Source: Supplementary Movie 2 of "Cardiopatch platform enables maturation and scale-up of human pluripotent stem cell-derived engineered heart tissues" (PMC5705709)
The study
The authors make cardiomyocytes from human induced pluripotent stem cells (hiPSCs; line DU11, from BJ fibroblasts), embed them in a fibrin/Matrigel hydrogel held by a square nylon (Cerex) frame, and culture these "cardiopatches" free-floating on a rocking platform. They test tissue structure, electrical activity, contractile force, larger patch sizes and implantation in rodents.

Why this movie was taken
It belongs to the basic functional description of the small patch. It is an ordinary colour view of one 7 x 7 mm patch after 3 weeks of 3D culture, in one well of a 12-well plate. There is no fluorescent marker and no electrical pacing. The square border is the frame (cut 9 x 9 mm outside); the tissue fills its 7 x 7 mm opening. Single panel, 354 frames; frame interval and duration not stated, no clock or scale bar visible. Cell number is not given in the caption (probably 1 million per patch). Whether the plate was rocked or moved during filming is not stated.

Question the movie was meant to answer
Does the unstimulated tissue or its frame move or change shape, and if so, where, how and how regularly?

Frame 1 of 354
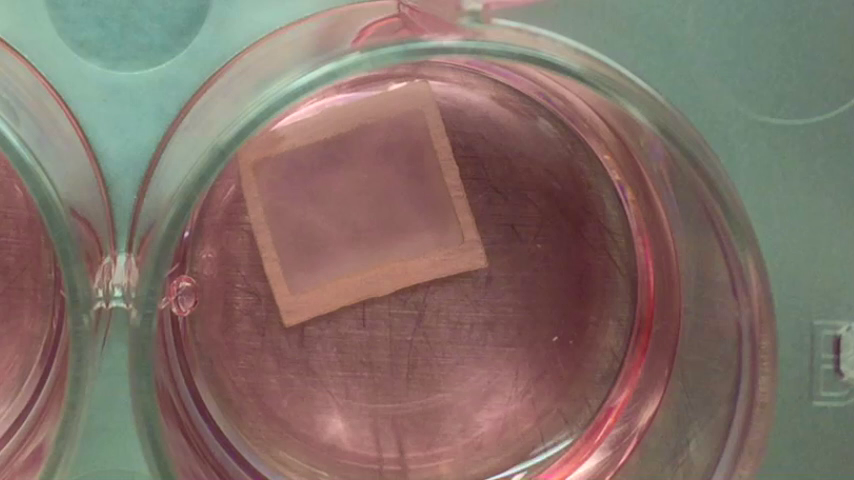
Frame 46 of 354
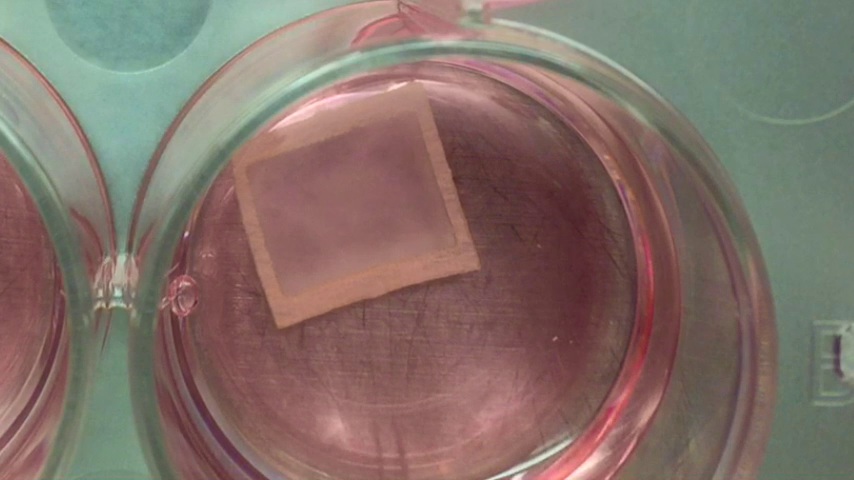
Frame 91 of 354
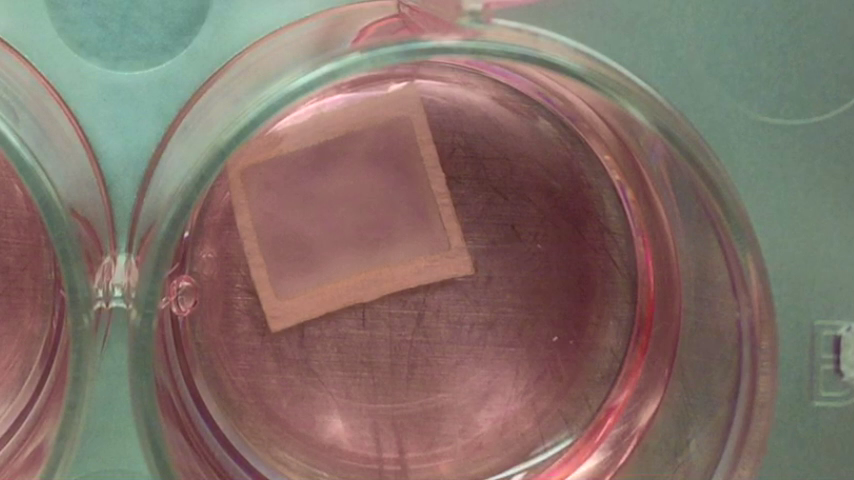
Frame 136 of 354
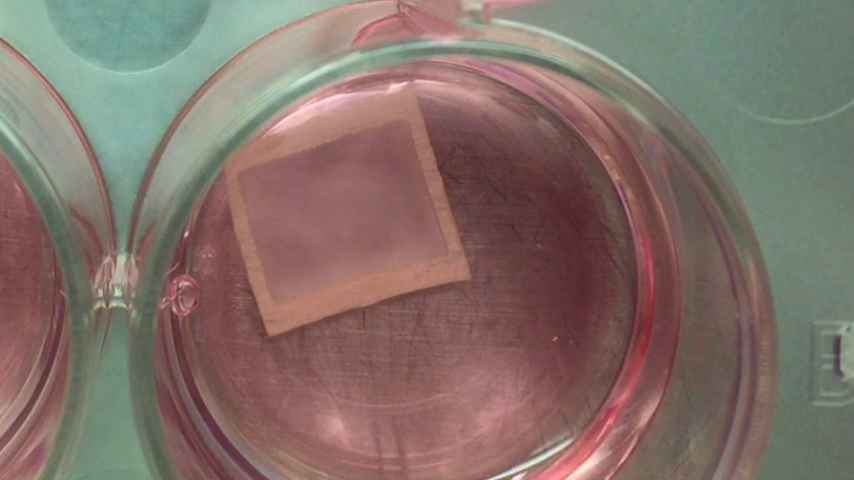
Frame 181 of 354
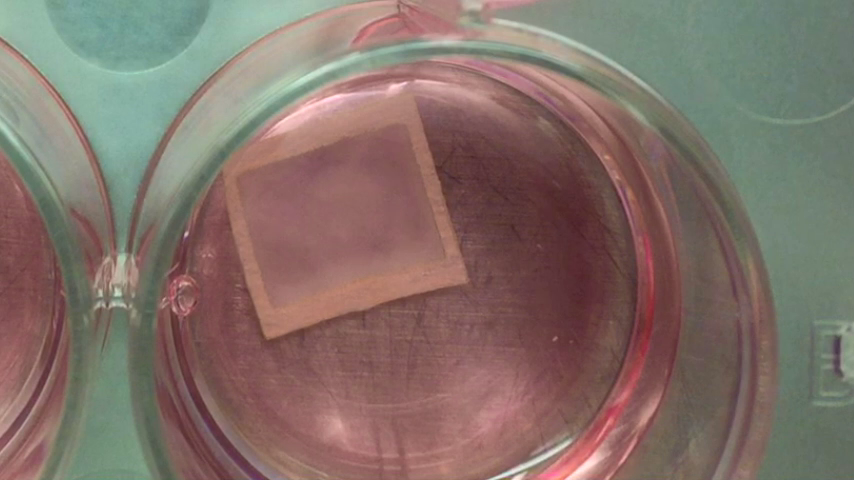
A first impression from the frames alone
Steps are longer than the visible stroke, and early ones point mostly across the main shortening axis. The opposite sides close by only about 0.1 mm per beat, yet the patch advances about 0.2 mm on average and about 0.25 mm in the first beat. Estimated from corner positions at frames 1, 21, 41 and 71, the first step runs almost wholly toward the neighbouring well, across the main shortening axis, and the second has a large component that way. Shortening across that direction is only about 0.3% (about 0.02 mm). A simple in-plane inchworm cannot step farther than its stroke, so this weakens the ratchet explanation in the notes. Inference: hidden out-of-plane cupping or flapping, expelled medium, or brief gliding may supply much of the thrust. Residual flow at the start could contribute to the first step only.

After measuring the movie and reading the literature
Beating heart patch steps farther than it shortens
In one movie of one small sheet of lab-grown human heart tissue, the sheet slides a step along its dish at each of nine heartbeats, and every step is longer than the sheet visibly shortens, the first two going mostly sideways to the direction in which it shortens.

What is not tested comes first. This is one patch, nine beats and one oblique view. The cause of the travel would need a side view, beads in the medium and a levelled, settled plate, and none exists here. The medium has no specks bright enough to follow; an injected-speck control shows the search would have found them. So flow is neither shown nor excluded.

What is seen is firm. At each of nine beats the patch shifts and stays where it stopped. The wall-side and centre-facing arms approach by about 0.09 mm, or 0.10 mm at mid-arm, while the other pair closes by at most 0.018 mm. Steps run from 0.288 mm in the first beat to 0.140 mm in the last, mean 0.193 mm. The step exceeds the stroke in nine of nine beats, also if the stroke is 15% larger. The first two steps are mostly across the shortening axis; the other seven are diagonal. A second tracker agrees and fixed marks on the plate stay put.

The reader's inference is half right. The sideways part cannot come from in-plane shortening. But a ratchet is not removed: in beats 3-9 the wall-side arm is drawn in while the centre-facing arm holds, then the centre-facing arm pushes out in relaxation. That travel is 1.03-1.26 mid-arm strokes in six of the seven beats and 1.73 in the other, so it is near the ratchet limit but above it.

The simplest account is that each beat frees the patch and a standing bias moves it, with the wall setting the later direction (using guessed well centres). Residual swirl, tilt or meniscus pull could be the bias. Any such influence need not be limited to step one, since step two is also large. Against simple swirl decay, the step after the single long pause is larger; that is one event.

Flapping or expelled medium remains possible but is not shown. Rim brightness and width give no clear lift signal; side-arm bowing is significant on two of four edges and has another reading; a slight beat-linked change in the glints has no resolvable displacement.

A Giga patch in Movie 6 goes the other way: in six of six measured beats it shortens far more than it moves. Nothing in the source text passages, Figs 1, 2, 3 and 5 or the supplements read reports travel. Designed muscle walkers are known; what is left is an undesigned single case, measured beat by beat.

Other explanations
1. Out-of-plane flapping or jet as main thrust (the reader's view), 0.3. For: steps exceed stroke in 9 of 9; in beats 1-2 about 85% and 74% of sideways travel comes after peak shortening, though in beats 7-9 only 38-48% does; both side arms' mid-points tend to shift the same way (inner right bow +1.94 +/- 0.22, outer left -0.99 +/- 0.35, but inner left -0.49 +/- 0.45 and outer right +0.17 +/- 0.51 not significant), which dragging ends would also give. Against or missing: rim brightness shows only slow drift, and rim width changes -0.21 +/- 0.10 px of 28.7. Lower-right glints change more at beats (0.54 against nulls 0.37-0.38), which might be surface motion, but their displacement is not clear of noise.
2. Pure in-plane inchworm, 0.03. For: arm sequence along b. Against: sideways part in 9 of 9 beats; b excess in 7 of 9.
3. Stroke strength setting step size: step length does not follow stroke across nine beats (r = 0.05), though stroke hardly varies.
4. Residual flow or tilt acting steadily, without beats, 0.05: motion nearly stops between beats, though small rest drifts are often in the step direction. As a bias released by beats it belongs to the preferred reading.
5. Camera or plate movement or codec flicker, 0.02: controls static.
6. Perspective or scale error, 0.03: 9 of 9 survives 15%; a larger error or strong out-of-plane foreshortening was not tested.

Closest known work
Nearest opened: PMC9417571 (in part), light-driven biohybrid walkers of engineered muscle on designed skeletons, up to 13 mm/min, with foot contact and friction discussed. Same: contracting tissue on a frame moves over a dish through contact and friction. Differs: designed walker stimulated at 4 Hz; no step-versus-stroke comparison in the passages read. What is left as new: a beat-by-beat account, in one undesigned cardiac patch, of steps longer than the in-plane stroke with a sideways part.
PMC9243582 (opened in part): non-living inchworm crawler whose deformation switches friction and sets direction. Differs: designed, fast vibration.
PMC7560679 (abstract only): hydrogel locomotion by shape change with friction modulation.
PMC6895104 (abstract only): image correlation of beating cardiomyocyte tissue that moves; no locomotion in the opening shown.
Cardiomyocyte walkers and swimmers are known from memory; I could not open a primary paper (a check failed), so that is a lead, not a test.

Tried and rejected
Corner templates lost several corners to the background; two landmarks were kept and edge fits replaced the rest. The inner centre-facing edge was too blurred for stroke, so the outer was used. First beat-locked null map was empty; the repeat showed a somewhat higher glint change, without resolvable displacement. The first speck search had no positive control; with injected specks, 10 grey levels or more stand out, 5 barely do, and the real floor region has none. Rim shading as a tilt signal: mostly slow drift. Step size against stroke: no relation (r = 0.05). Step size against preceding interval: r = 0.60, but only through beat 6 (r = -0.21 without it). Searches for a primary cardiac-walker paper found none.

